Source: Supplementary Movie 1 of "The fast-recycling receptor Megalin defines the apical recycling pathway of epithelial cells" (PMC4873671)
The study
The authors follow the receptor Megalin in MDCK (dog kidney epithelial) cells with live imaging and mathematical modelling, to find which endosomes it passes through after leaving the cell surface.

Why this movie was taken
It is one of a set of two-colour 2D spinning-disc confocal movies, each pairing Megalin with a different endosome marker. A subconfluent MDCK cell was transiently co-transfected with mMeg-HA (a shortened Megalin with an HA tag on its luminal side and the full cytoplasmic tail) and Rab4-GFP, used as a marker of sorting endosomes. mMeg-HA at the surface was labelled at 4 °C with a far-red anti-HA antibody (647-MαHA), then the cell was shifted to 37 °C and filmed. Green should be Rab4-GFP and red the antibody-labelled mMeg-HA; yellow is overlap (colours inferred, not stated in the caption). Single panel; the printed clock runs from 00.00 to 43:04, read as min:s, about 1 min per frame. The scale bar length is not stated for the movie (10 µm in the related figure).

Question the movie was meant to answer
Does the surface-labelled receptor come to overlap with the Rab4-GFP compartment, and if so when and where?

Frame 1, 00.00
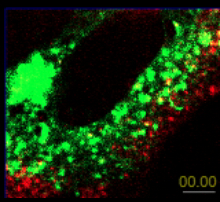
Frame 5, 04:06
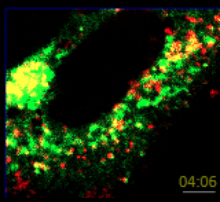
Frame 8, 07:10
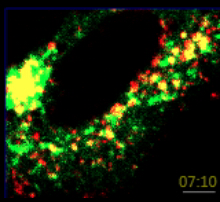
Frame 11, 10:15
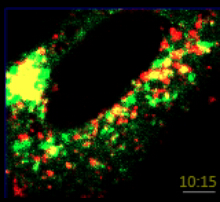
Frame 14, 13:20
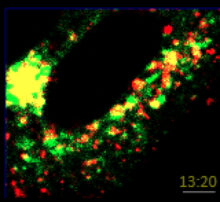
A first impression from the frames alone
Receptor appears inside the Rab4 mass before it fills the rim. From about 1 min, receptor shows as scattered spots within the mass. These spread and merge over the next minutes, while much of the outer rim stays Rab4-only. If carriers arrived sideways from the cell margin and were captured at the rim, the rim should load first. Core-first filling could mean that receptor enters from plasma membrane just above or below the mass, that carriers run straight to a microtubule-organising centre inside it, or that the rim is a Rab4 domain that does not accept this cargo. Saturated Rab4-GFP hides the mass's internal structure, but it does not explain why receptor avoids the rim.

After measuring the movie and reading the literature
Receptor seems to avoid endosome cluster's rim
In the one cell filmed, freshly internalised Megalin appears within a minute as spots inside a dense Rab4 cluster, but the Rab4-only rim around them can be produced by an over-bright green display of a blurred or domed cluster, so the movie does not show that the centre fills before the edge.

First, what cannot be tested. The Rab4 signal is clipped, the true thickness of the cluster is unknown, no centrosome is marked, and only one cell with Rab4 was filmed in 2D. The conclusion below is that display and geometry are enough to explain the pattern, not that they have been shown to cause it.

What is seen: surface-labelled Megalin is nearly absent from the juxtanuclear Rab4 cluster at 0 min, forms about ten spots in it at 1 min, and merges into a solid block over the next seven to ten minutes inside a green border. The first reader's picture is on the screen.

Does the centre really load first? Clipped green pushes the visible outline into blur and thin edges. The early receptor profile multiplied by ten and clipped comes close to the green edge, and a synthetic cluster loaded everywhere in parallel, domed or flat, shows the same green rim and centre-out fill. When receptor is eventually as clipped as Rab4, it covers 87% of the green area, against 50% at frame 5, although the green area has also shrunk. Rim-to-core receptor ratio barely changes from frame 2 to frame 6 (0.19-0.27).

Spot positions give a divided answer. With a generous outline, the 1-2 min spots are deeper than uniform in 14 of 15 settings. With a tight outline this is true in 0 of 10, and compared with where receptor later accumulates, in 0 of 25. The test would have caught spots wholly in the inner half (power at least 0.94), but a weaker bias could be missed.

Some measurements favour the reader. A fixed profile fits frames 5, 9, 11, 15, 33 and 43 less well, with extra receptor at and outside the edge, and receptor becomes relatively less central with time, though saturation alone does that. In the TfR movie receptor is core-rich, its inner/outer ratio rising from 1.5 to 3.7 and then falling to 1.8; the Rab11 movie shows no consistent bias in either mass. The three 3D movies are fixed-angle projections: they show labelled surface near the clusters, but no route.

What survives: in this cell the first spots are not confined to the outer half. That does not exclude sideways arrival, which one-minute frames would miss (inference).

The paper pictures this cluster filling (Fig. 3a; Supplementary Fig. 4) and plots only total overlap. Perinuclear Rab4 pools are known. I found no report of core-first loading, and this movie does not establish it.

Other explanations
1. Entry from the overlying surface, about 12% as the cause of a real core bias. For: the 3D view of the Fig. 3 cell shows labelled surface over the nucleus and near the mass at time 0. Against: a fixed-angle projection shows no path; in the TfR side view red first appears low in the mass, under a dark gap, in frames 5-10. Untested.
2. Carriers run to a microtubule-organising centre inside the mass, about 10%. For: ordinary biology; several frame 2-3 spots lie 11-18 px deep. Against: scattered spots, not one focus; no centrosome marker. Untested.
3. A Rab4 rim that refuses this cargo, about 3%. Against: outermost 2 px rise 12 to 101 to 144 (frames 2, 11, 43). The shrinking green outline contributes to the last rise.
4. Other or mixed, about 3%. Cropped edge and repeated frames were checked and do not produce the pattern.

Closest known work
PMC4873671 (source, passages opened) is nearest: same cell, same loading of the mass; no radial analysis.
PMC10511057 (passages opened): RAB4B recycling endosomes near the Golgi ribbon, on early endosomes and in peripheral dots; recycling endosomes cluster at the microtubule-organising centre. Same: perinuclear Rab4 pool. Differs: no surface-receptor loading by radial position.
PMC2808209 (passages opened): Rab4 domains separable from EEA1 and Rab11 domains. Same: Rab4 subdomains exist. Differs: neurons and HeLa, domains on endosomes, not rim and core of a cluster.
PMC11853475 (search opening only): layered pericentriolar zone, recycling compartment central and sorting endosomes around it; a lead only.
Left as new: only an untested possibility of core-first loading; 7 searches found no match.

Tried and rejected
Radial profile counting the cropped left frame edge as rim, replaced by a mirrored mask. Spot tests with a G>60 outline, dropped because spot number jumps between 16-17 and 38-45 from frame to frame as the mask leaks. Automatic 3D mass segmentation, unstable (98 to 52365 px), so only the views are used. Rab11 lower mass: 0-3 spots per frame, too few. The source figures are not available as pixel data in the sandbox, so the uncropped mass in Fig. 3a was judged by eye.

